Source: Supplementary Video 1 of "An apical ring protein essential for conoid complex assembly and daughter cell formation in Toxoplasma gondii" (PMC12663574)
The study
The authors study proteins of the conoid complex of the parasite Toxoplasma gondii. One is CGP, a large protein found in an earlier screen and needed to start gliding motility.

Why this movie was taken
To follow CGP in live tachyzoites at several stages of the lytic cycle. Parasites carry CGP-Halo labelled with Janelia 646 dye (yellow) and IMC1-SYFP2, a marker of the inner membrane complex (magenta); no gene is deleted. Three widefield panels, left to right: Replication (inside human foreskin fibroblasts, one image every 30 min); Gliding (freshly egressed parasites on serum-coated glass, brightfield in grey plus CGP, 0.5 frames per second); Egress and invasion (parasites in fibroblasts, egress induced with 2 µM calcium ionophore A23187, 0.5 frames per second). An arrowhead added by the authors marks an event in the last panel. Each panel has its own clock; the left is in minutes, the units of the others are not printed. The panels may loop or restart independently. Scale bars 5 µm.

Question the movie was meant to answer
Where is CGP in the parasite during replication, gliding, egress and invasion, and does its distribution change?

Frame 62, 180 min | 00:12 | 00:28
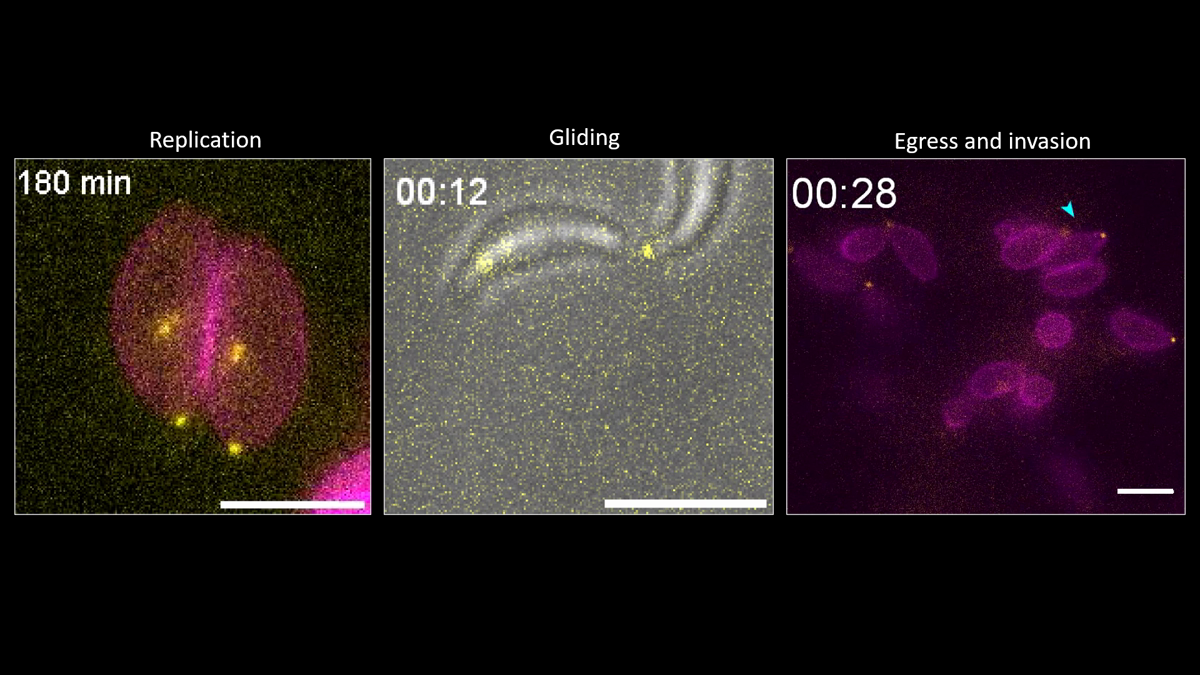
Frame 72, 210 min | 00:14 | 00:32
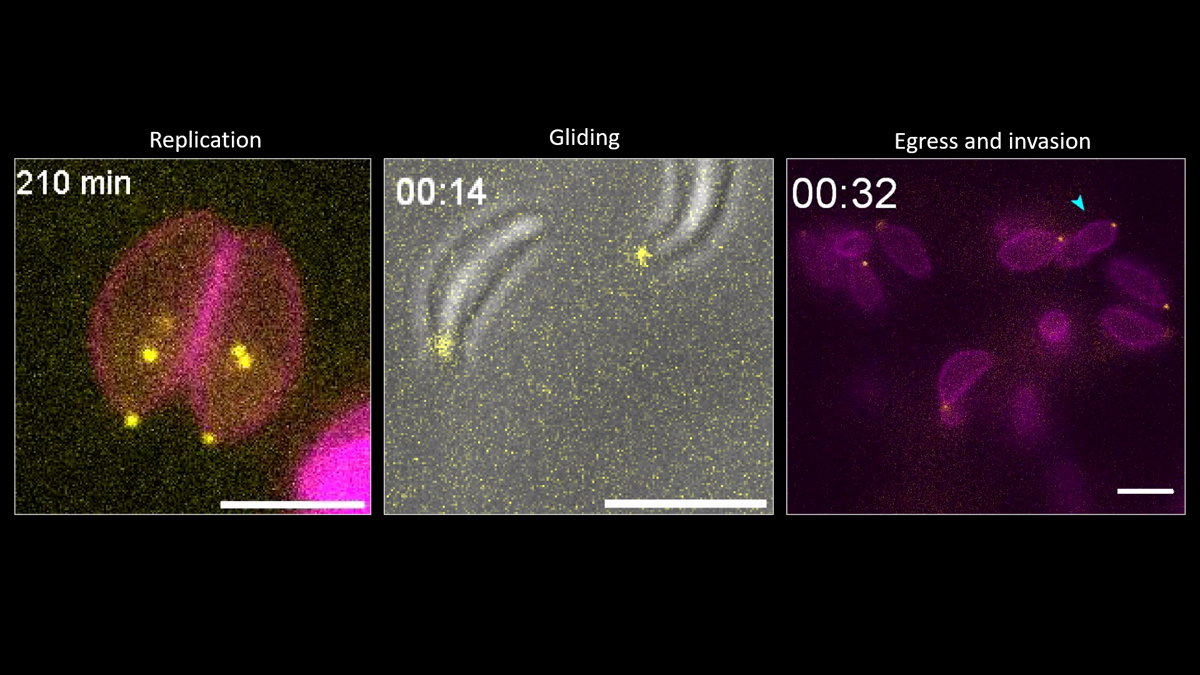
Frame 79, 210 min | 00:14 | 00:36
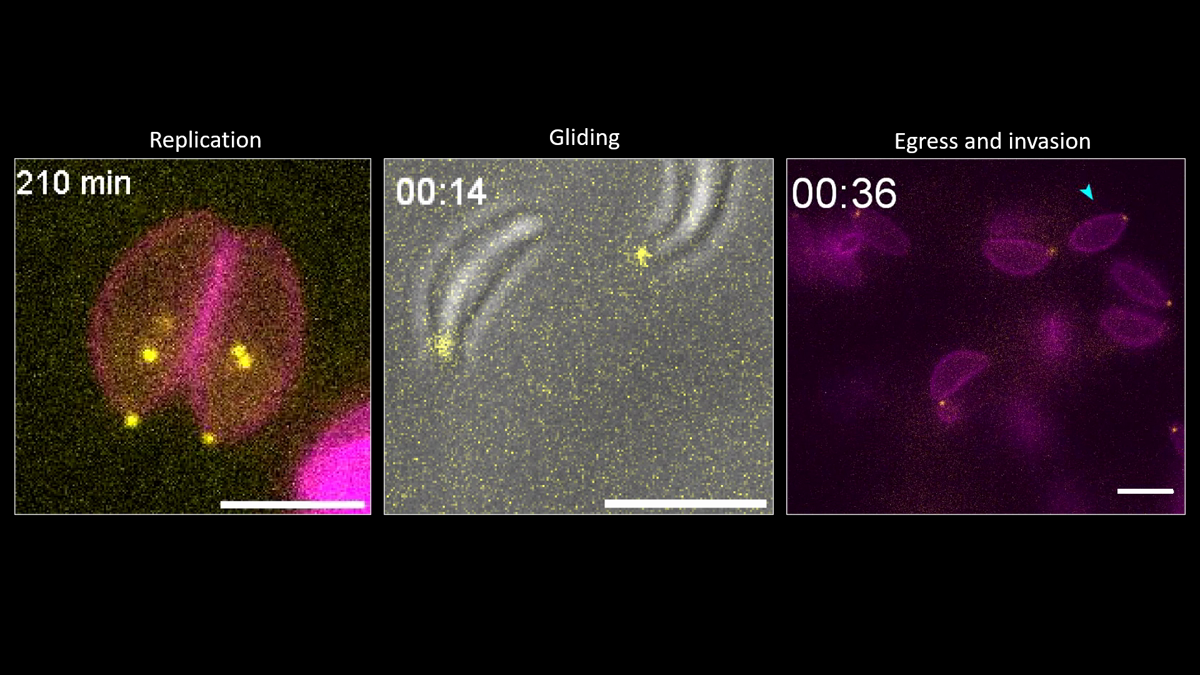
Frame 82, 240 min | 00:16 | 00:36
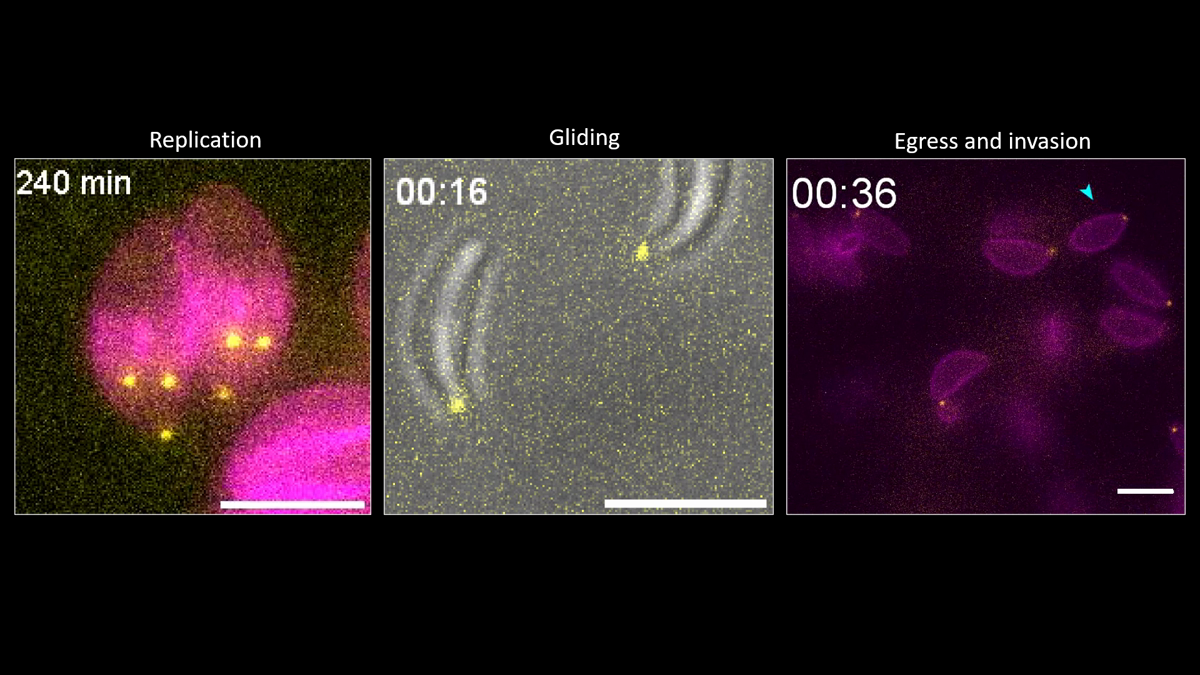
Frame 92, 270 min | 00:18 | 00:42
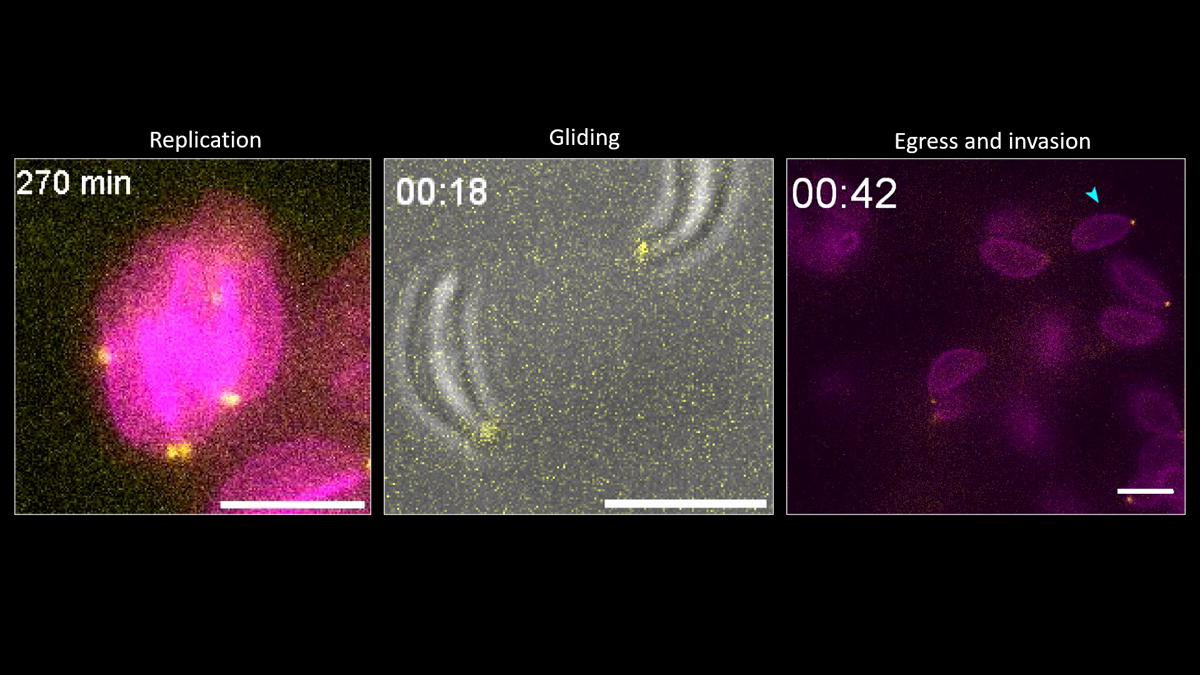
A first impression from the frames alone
CGP marks daughter apical complexes before a daughter IMC1 scaffold is visible. Seen: one internal CGP focus per mother at 180 min. By 210 min there are two per mother, while IMC1 still outlines only the mothers. IMC1 rises inside, basal to the foci, at 240 min. In the partly visible lower vacuole, internal foci appear at 60 min, a pair at 90 min, and an IMC1 surge at 120-150 min, so the order repeats in a vacuole about 2 h out of step. Established: daughter conoids form early in endodyogeny, and IMC1 joins the bud scaffold. Inference: CGP is an early structural part of the new apical complex, not something added to a mature cell when it becomes motile. That matters for a protein whose known role is starting gliding.

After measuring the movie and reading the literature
Gliding protein marks daughters before their shell shows
In the one dividing Toxoplasma vacuole that is fully in view, spots of the gliding protein CGP appear inside both mothers before the skeleton protein IMC1 brightens around the daughters, an order that the paper's own fixed images already show or imply.

First, the limits. One vacuole with two mothers can be followed fully; a second is cut by the panel edge. Images are 30 min apart and the z-plane shown is not stated. Finer timing, z-stacks and an earlier bud marker are not available, so the movie cannot prove that no daughter IMC1 existed when CGP appeared.

Toxoplasma builds two daughters inside each mother. Each starts as a small apical complex and grows a scaffold backwards. CGP sits in the preconoidal rings at the tip; IMC1 is part of the scaffold.

Within those limits the order is there. In both mothers of the left vacuole CGP is only at the tip until 150 min, internal at 180 min, brighter at 210, and in two pairs at 240. IMC1 in the bud zone stays at 30-45 grey levels at 180 and 210 min and reaches 143-155 at 240, most strongly just basal to the foci. The cut-off vacuole agrees: internal foci at 60 min, a pair in one mother at 90, IMC1 near the foci up from 51-97 to 116-155 at 120.

Several measurements cut against the strong form. The 180 min foci are elongated and one has two peaks, so 'one, then two' is not shown. At 210 min a weak IMC1 excess surrounds the foci, exceeded by 1-3% of random positions, though a tip control comes close. Blue excess at early foci is larger than simulated codec leak, yet tips show it too. Plane or orientation changes at 180 and 240 min. The lag is therefore one to two images at best.

The biology is already in the paper. Its text on this movie says only that CGP stays at the tip. But Fig. 1e shows control mothers outlined by IMC1 with CGP pairs inside, and Supplementary Fig. 9b stages CGP through replication, with pairs present before IAP3 appears. Fig. 3a pairs CGP with early ASAF1 arcs, and Fig. 7 draws a CGP-bearing arc in its first stage. The text says rings begin to assemble during endodyogeny and that this first assembly does not need CGP; presence therefore does not imply an early structural need. IMC1 loads later than IMC3, IMC6 and IMC10, so preceding IMC1 is not preceding the scaffold.

What was seen is an order in one vacuole, with support from another. Cause and mechanism are untested. What is left as new is a coarse live lag, better measured every 2-5 min in 3D with IMC3 or IMC32 beside IMC1. I score it low.

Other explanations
(a) Some daughter IMC1 is already present around the foci at 210 min: about 30%; at 180 min about 10%. For: excess 6-10 grey levels, 1.3 and 3.3% of random positions as high. Against: tip control +5.7, unexplained blue leak at foci, two cells. It shortens the lag, it does not reverse it.
(b) Plane or rotation change rather than new IMC1 explains the 240 min jump: about 7%. For: sharpness falls and basal ends also brighten. Against: the rise is 4-5 fold in the bud zone and lower at the basal ends, foci at 210 are sharp, and brightness goes on to 270 min.
(c) A point-like marker is easier to see than a thin sheet, so the lag is partly sensitivity: about 25% as a contribution.
(d) Codec or channel leak making the CGP foci: under 2% (green 100+).
(e) CGP aggregates rather than daughter complexes: under 2%; they resolve to two per mother and lie apical to daughter IMC1 at 240 min.

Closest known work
Nearest, PMC12663574 (source, opened): CGP pairs in mothers before IMC1 buds (Fig. 1e) and before IAP3 (Suppl. Fig. 9b), in fixed cells; lacks the order in one live cell and any lag. PMC12918799 (2026 preprint, passages opened): PCR1 incorporated with APR8, APR2, APR3 before cytoskeletal structures; RCC1-2 before ISP1 and IMC1; same order with other proteins. PMC13175489 (2026, passages opened): IMC1 loads later than IMC3/6/10, so preceding IMC1 is not preceding the scaffold. PMC12421850 (2025, passages opened): conoid forms concomitantly with APR and microtubules; BCC0 precedes nascent microtubules. PMC13518913 (2026, passages opened): repeats that FRM1 is recruited early to nascent conoids. The 2022 paper that first described CGP was not found in two searches and not read. LEFT AS NEW: only a live, one-vacuole CGP-to-IMC1 order with a coarse lag.

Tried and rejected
Looped frames 113-153 as a repeat. Fixed-box IMC1 for the lower vacuole: confounded by movement, replaced by ROIs moved with the foci. Codec simulation as full cause of blue at foci: too small. Hidden IMC1 rim: weak at 210 min, undecided. Focus change as the whole cause of the 240 min jump: contributes, but the rise is strongest in the bud zone. Peak-list hits on scale bar and border discarded by position. Video 7 as a CGP control: no CGP.

